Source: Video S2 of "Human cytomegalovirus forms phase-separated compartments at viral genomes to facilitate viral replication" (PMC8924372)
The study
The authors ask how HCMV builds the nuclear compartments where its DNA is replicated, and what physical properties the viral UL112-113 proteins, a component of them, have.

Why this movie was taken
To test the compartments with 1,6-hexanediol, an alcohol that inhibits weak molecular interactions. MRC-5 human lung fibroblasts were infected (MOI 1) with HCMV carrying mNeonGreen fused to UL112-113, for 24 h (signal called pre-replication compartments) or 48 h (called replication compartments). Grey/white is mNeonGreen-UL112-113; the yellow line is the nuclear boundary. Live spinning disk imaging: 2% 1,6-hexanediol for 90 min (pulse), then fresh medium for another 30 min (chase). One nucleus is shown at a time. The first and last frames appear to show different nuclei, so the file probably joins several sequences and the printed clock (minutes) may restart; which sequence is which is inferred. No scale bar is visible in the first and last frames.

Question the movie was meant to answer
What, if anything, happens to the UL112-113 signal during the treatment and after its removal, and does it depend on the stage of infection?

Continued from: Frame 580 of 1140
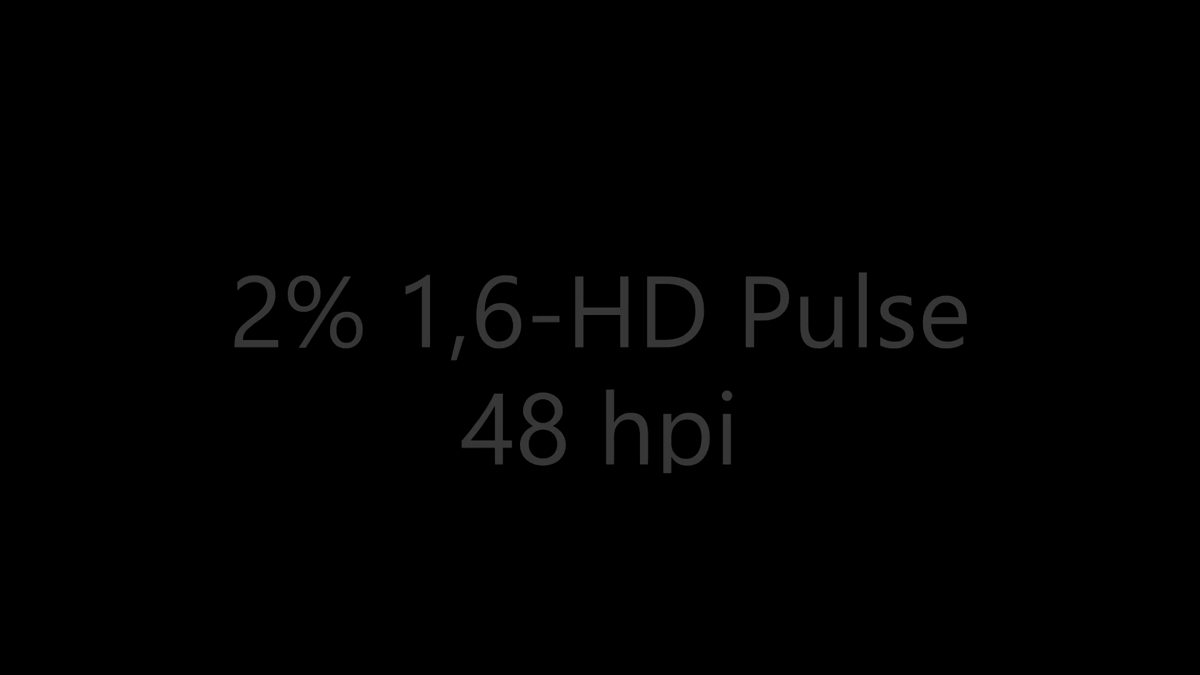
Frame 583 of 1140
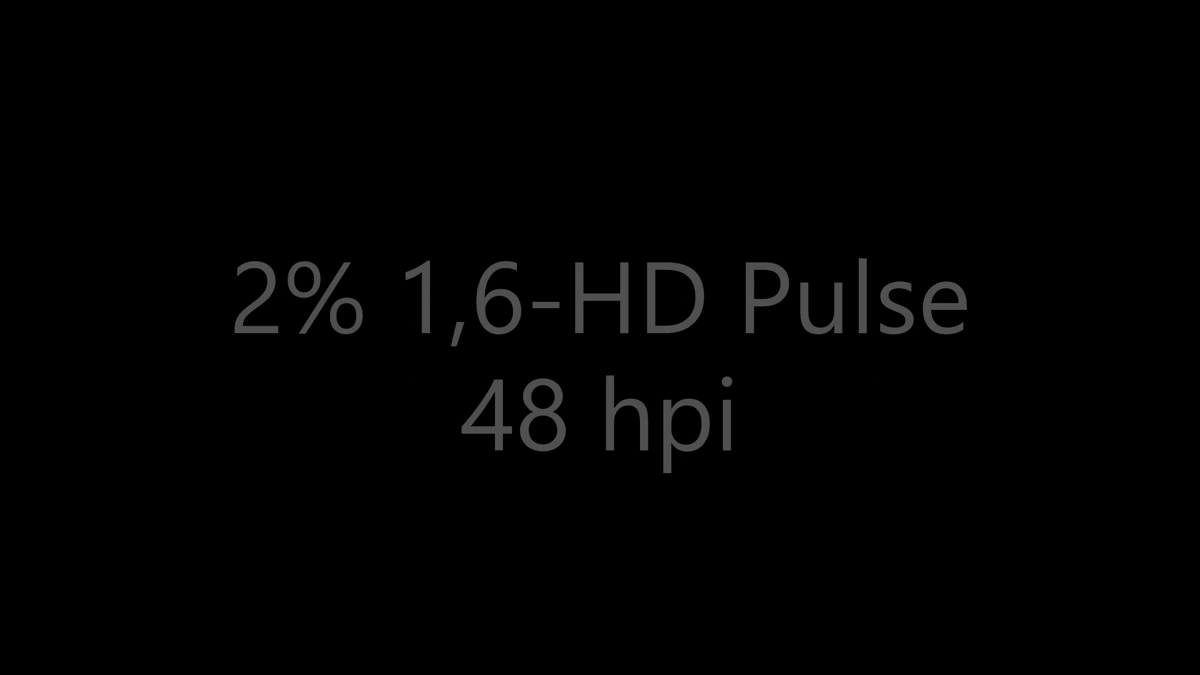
The infected nucleus is still hidden by the 48 hpi pulse title, so these frames add no evidence about how UL112-113 is held at the later stage.

One caution applies to either outcome. In other condensates, hexanediol mainly weakens hydrophobic contacts and does much less to charge-based ones, such as those between basic protein regions and DNA. If UL112-113 stays in place at 48 h, that would therefore not show that the compartment has become solid: its molecules could still move and exchange while held by contacts the drug spares. Telling these apart would need a measure of mobility, such as photobleaching recovery. If the compartment loses only part of its protein, a matching rise in the nucleoplasm, without nuclear shrinkage to explain it, would point to a loosely held fraction alongside a resistant one.

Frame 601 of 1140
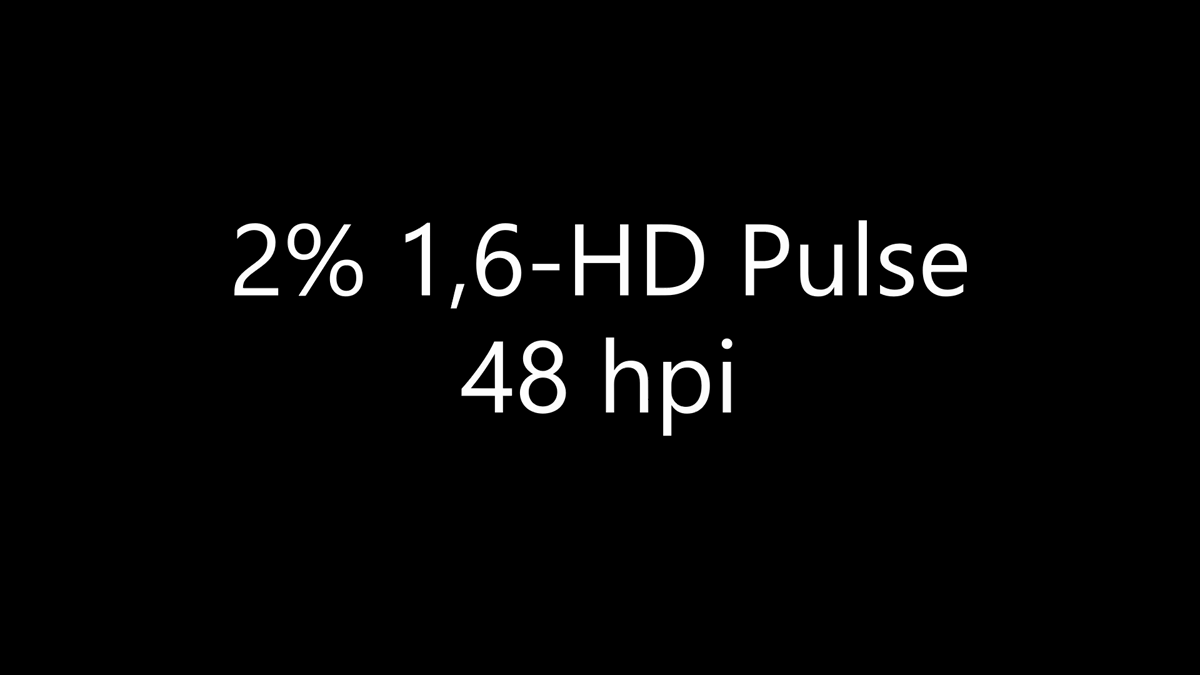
The infected nucleus is still behind the 48 hpi pulse title, so these frames show nothing about UL112-113 at the later stage.

Where any loss occurs within the compartment could be as informative as how much. If weak contacts hold UL112-113 throughout, a compartment should probably shrink from its edge and lose its shape, as the large bodies did at 24 h. If viral DNA forms a scaffold and UL112-113 is only partly attached to it, the signal could instead dim while the overall outline stays, perhaps leaving a coarser pattern where bound protein remains. The 24 h nucleus sets the time scale: its large bodies were mostly lost within about 30 minutes, so a compartment still well defined long after that would suggest a real difference in how the protein is held, subject to the earlier cautions about size and cell-to-cell variation.

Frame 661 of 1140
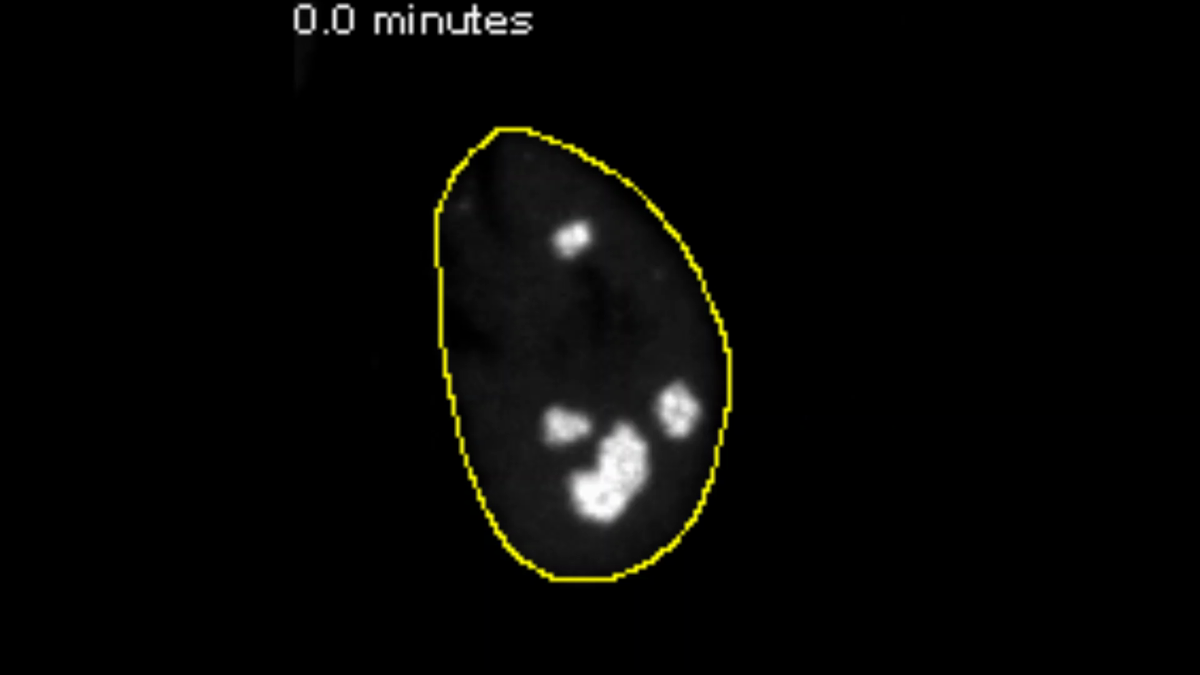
At 48 h, most of the visible UL112-113 sits in a few lumpy compartments with little in the nucleoplasm, as expected if replicating viral DNA and its bound proteins now help shape them. At 0.0 minutes one large bent, two-lobed compartment lies near three smaller ones, and none is as round as the 24 h bodies. The two lobes may be neighbouring compartments that met without rounding up, which would suggest slow relaxation or an internal scaffold, though one image cannot show a merger.

Small dimmer spots inside the compartments suggest that UL112-113 is unevenly packed, perhaps around DNA or other replication proteins. The diffuse signal looks weaker than at 24 h, which could mean more complete recruitment, but display scaling may differ between sequences. The darker patches in the nucleoplasm could be nucleoli or dense host chromatin.

This is the baseline: the low diffuse signal should make any released UL112-113 easier to detect.

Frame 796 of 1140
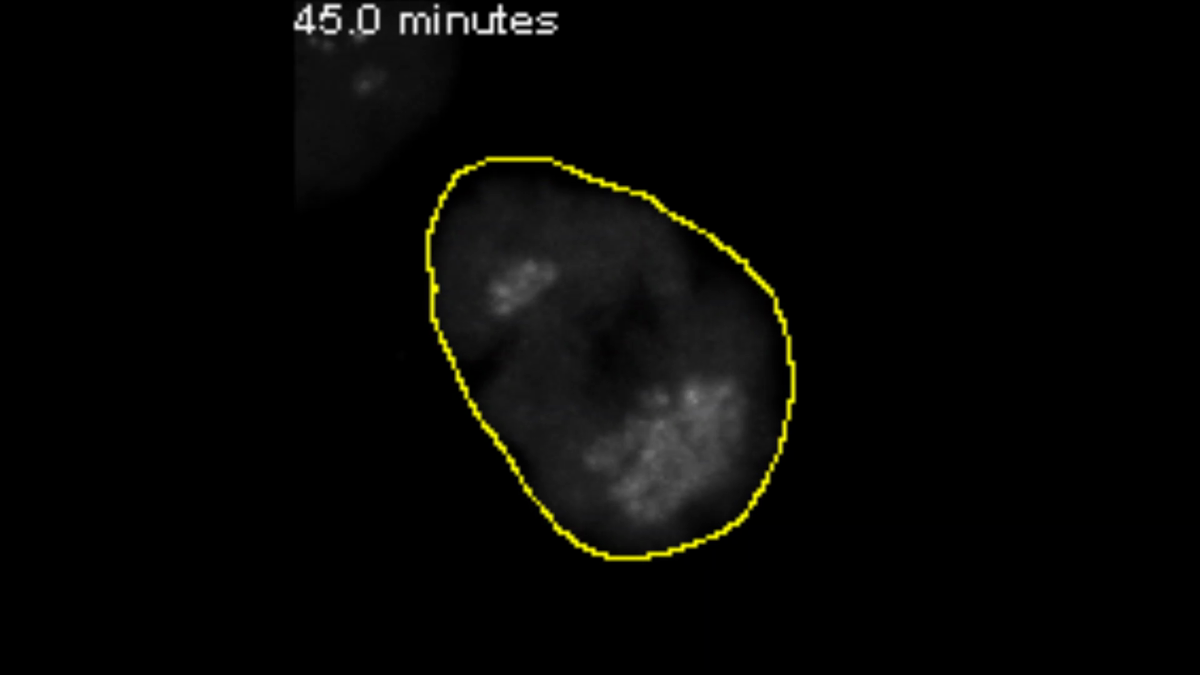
At 48 h, hexanediol loosens the UL112-113 compartments and draws part of the protein out, but does not dissolve them, so something besides drug-sensitive weak contacts holds the rest in place. The compartments dim sharply within 10 minutes as they spread and lose compact outlines, and by 20 minutes they cover nearly twice their starting area. From 20 to 45 minutes they change slowly, leaving broad, grainy patches at a time when the 24 h bodies were almost gone.

Weak contacts probably pull UL112-113 and viral DNA into a dense mass; without them, a DNA-based network could swell while keeping bound protein. Swelling is only part of the dimming: the share of nuclear signal enriched in compartments falls from about half to about a quarter in 10 minutes, while the nucleoplasm becomes about 50% brighter. The nucleus shrinks only slightly and its total signal drops by less than a tenth, so this is mainly redistribution, a loosely held fraction moving into the nucleoplasm. Saturation at the start makes the loss a minimum, and out-of-focus light adds uncertainty. I expected the outline to stay; instead it expands.

One neighbouring compartment meets the large one by 5 minutes and a second by 20, without rounding up, so this may be swelling into contact or overlap rather than fusion. The nucleus shortens early and later broadens, suggesting that the drug affected this cell too.

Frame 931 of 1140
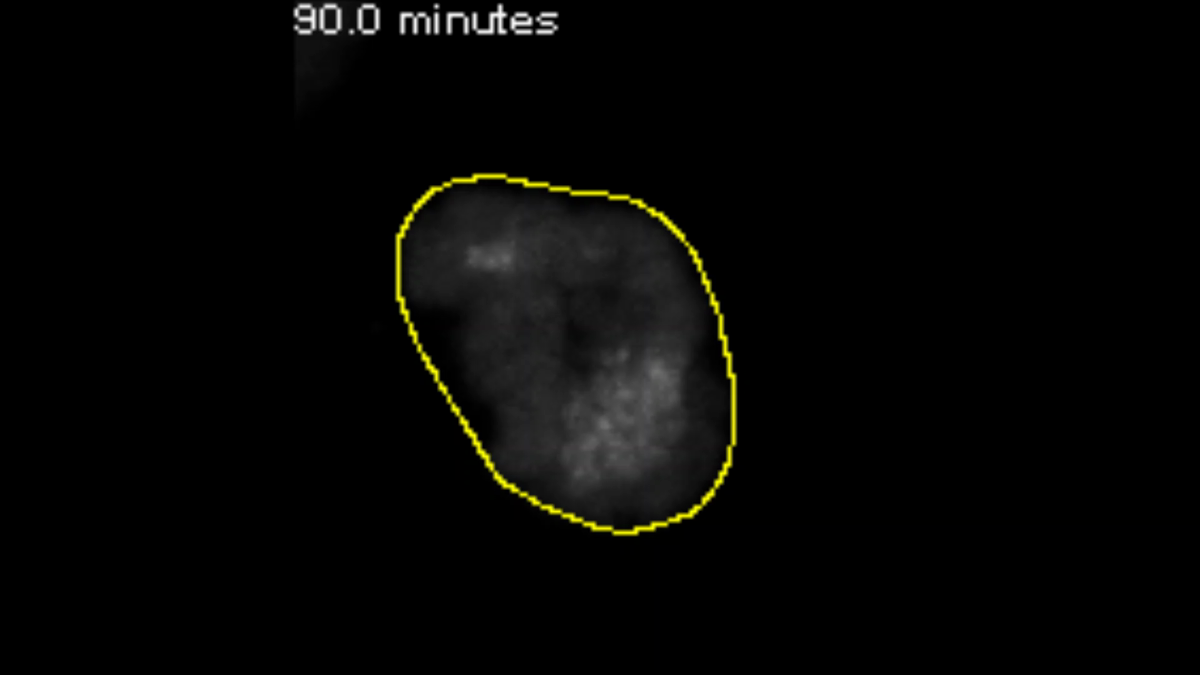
The 48 h compartments keep a resistant part of their UL112-113 through the rest of the pulse, which strengthens the case for a drug-resistant network. After the early spreading, the large compartment holds its irregular, grainy form from 45 to 70 minutes and then narrows, ending about a quarter smaller at 90 with its average brightness unchanged, when the 24 h bodies had essentially dispersed. It neither rounds up nor scatters, so bound protein on replicated viral DNA is a plausible scaffold, although UL112-113 contacts that resist hexanediol could also hold it. By 90 minutes about a fifth of the nuclear signal is still enriched in compartments, against about half before the drug.

The smaller separate compartment shrinks further, losing about 40% of its area from 45 to 90 minutes, but what remains is as bright as the large one. It may contain less DNA or lose protein faster through its relatively larger boundary, but a focus shift could contribute. The nucleoplasm brightens by about a quarter while the nucleus loses about 15% of its area, so shrinkage explains much of that rise and further slow release is possible but not established.

The nucleus becomes smaller and indented, probably from prolonged drug stress; this could also account for part of the large compartment's late narrowing. Washout will test whether the loosened network can compact again.

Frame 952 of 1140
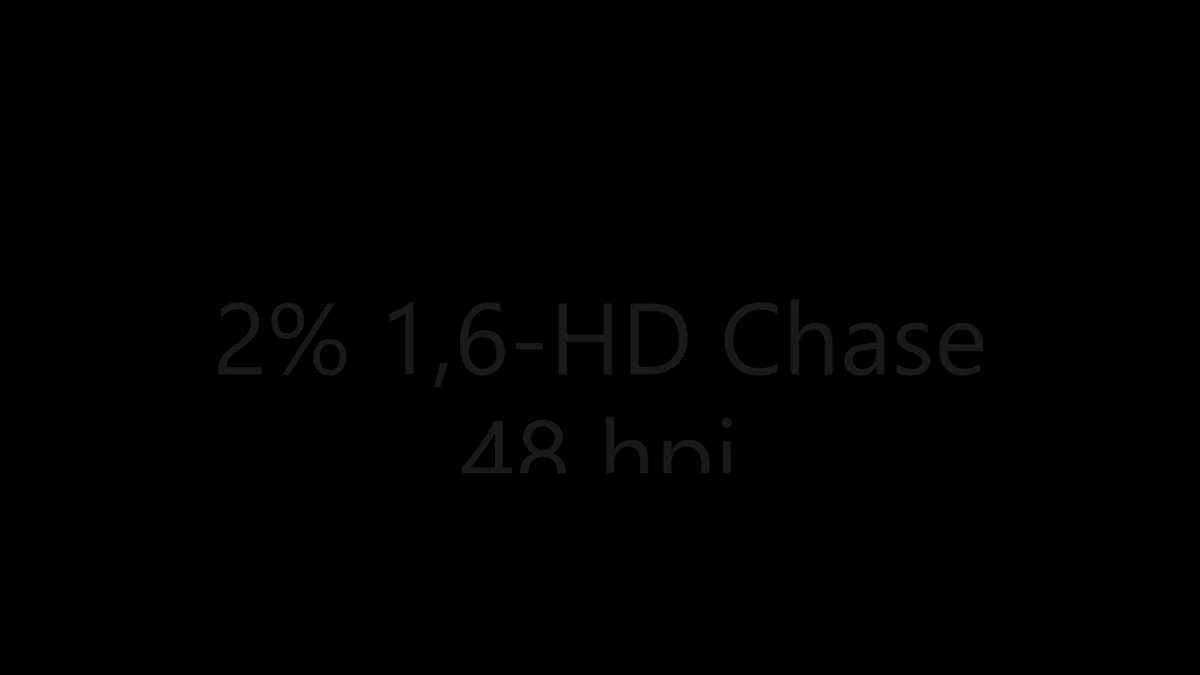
The infected nucleus is out of view behind the 48 hpi chase title, so the 48 h pulse has ended with UL112-113 still held in one broad, grainy compartment and one small patch.

The chase now asks a different question from the one at 24 h, where nearly all the protein had to gather again. Here a resistant part of the UL112-113 never left, while a larger share of the original enrichment moved into the nucleoplasm. If restored weak contacts mainly pull the loosened network together, the large compartment would become smaller and brighter in place, and its grains would merge into a smoother mass. Brightening without shrinkage, together with a drop in the nucleoplasm, would instead point to recapture of released protein. New round bodies away from the old sites would suggest that free UL112-113 can still condense without a pre-existing compartment. If the compartment stays spread out, the drug may have lastingly rearranged the viral DNA or its bound proteins, or 30 minutes may be too short for a large network to relax.

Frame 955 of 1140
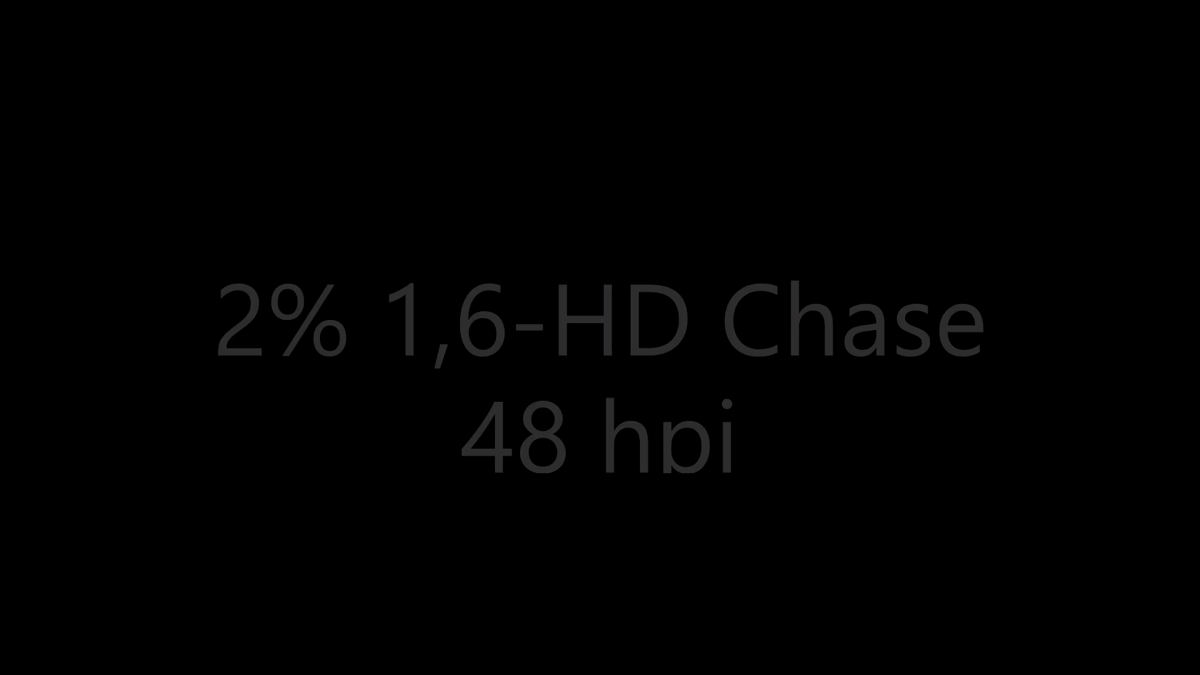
The infected nucleus is still hidden by the 48 hpi chase title, so these frames add no evidence about how UL112-113 responds to removal of hexanediol.

The chase can also revisit a question the pulse left open: whether the compartments that met as they spread had joined or only swollen into contact. If each is organised around its own viral DNA, restored weak contacts should probably pull them back into separate masses near their original places. If their contents mixed, they would more likely contract as one body. Renewed attraction could also hold neighbours together without mixing, so separation would be the more informative result. The small remaining patch is a second test: if it brightens in the same place, a scaffold probably survived there after most of its UL112-113 left, although a change of focus could look similar.

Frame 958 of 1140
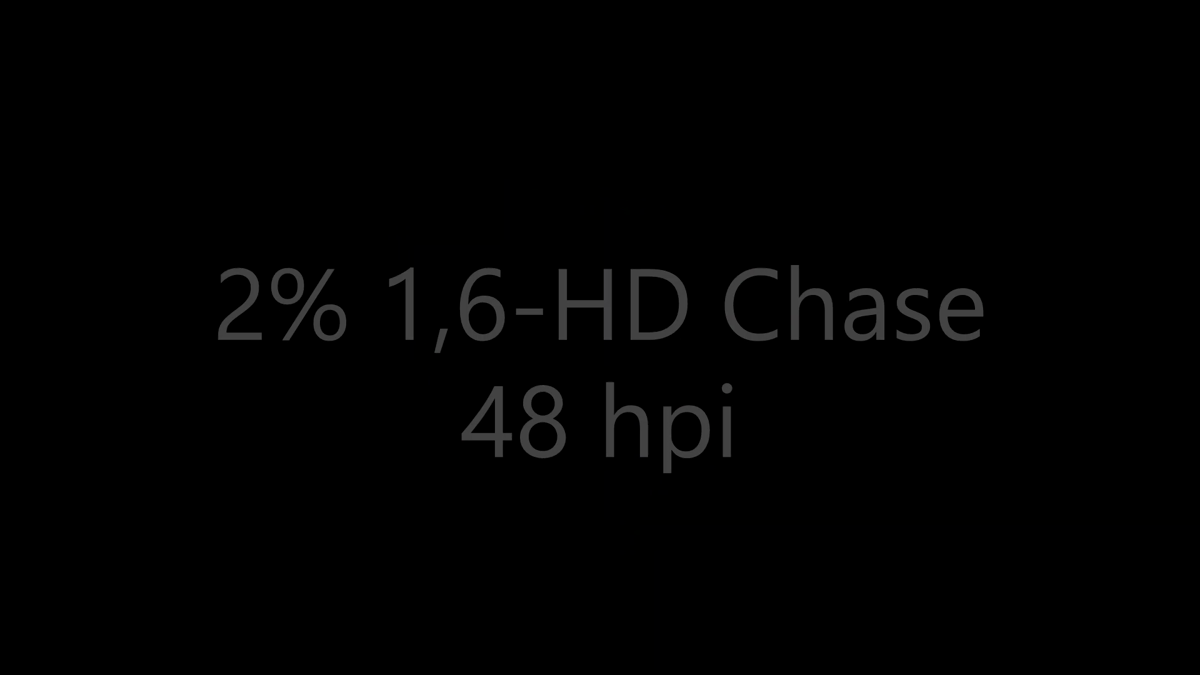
The infected nucleus is still out of view behind the 48 hpi chase title, so these frames say nothing new about how UL112-113 responds once hexanediol is removed.

The speed of any recovery will be worth comparing with 24 h, where compact bodies were back by 10 minutes. At 48 h, UL112-113 that stayed in the compartment has only a short distance to move, so restored weak contacts could act quickly. If compaction is instead slow, the limit is probably the viral DNA, since long, crowded molecules rearrange more slowly than free protein. The nucleus is again a confounder: it ended the pulse smaller and indented, and if it re-expands after washout it could stretch or dilute the compartment and so mask contraction. The compartment's size is therefore best judged relative to the nucleus around it.

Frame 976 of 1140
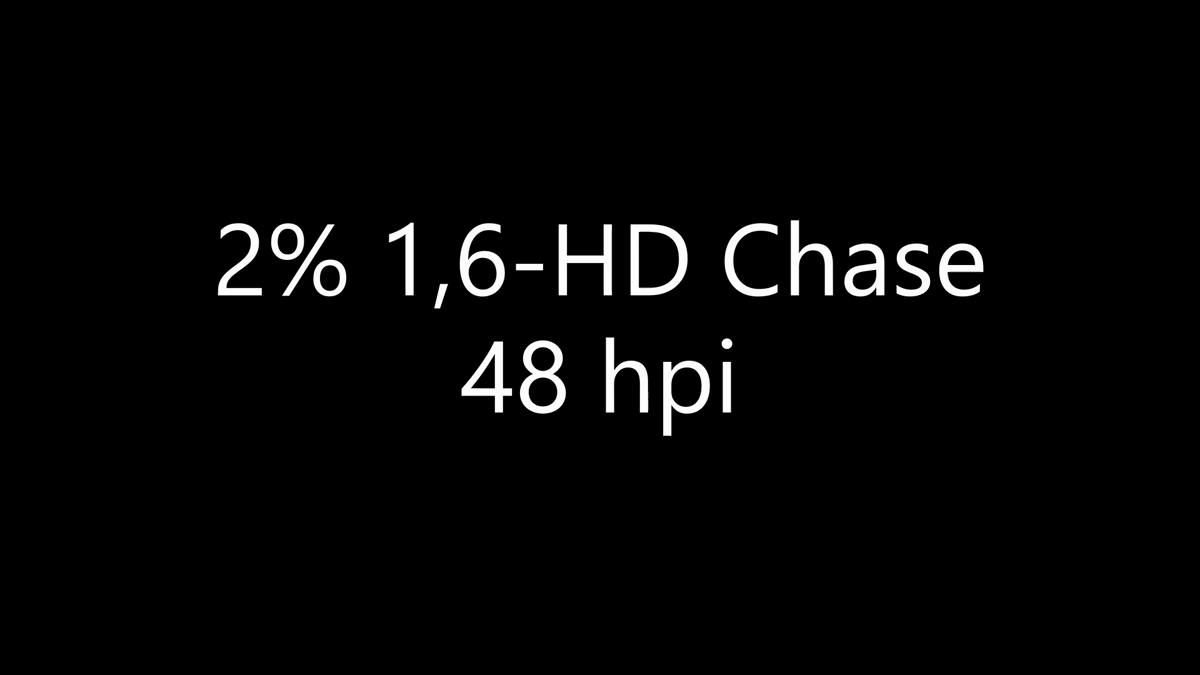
The infected nucleus is still out of view behind the 48 hpi chase title, so these frames add no evidence about whether the loosened UL112-113 compartments compact again.

The shape they take after washout could say something about the material itself. If replicated viral DNA forms an entangled or cross-linked network, the compartment should behave partly like a swollen gel, and restored weak contacts would probably shrink it back toward its earlier bent, two-lobed form. If the drug freed its parts to flow past one another, it should instead contract into a new shape, rounder if surface tension dominates. Deformation of the nucleus could also change the outline, and a stiff network may move little within 30 minutes, so an unchanged shape would not by itself show permanent damage.

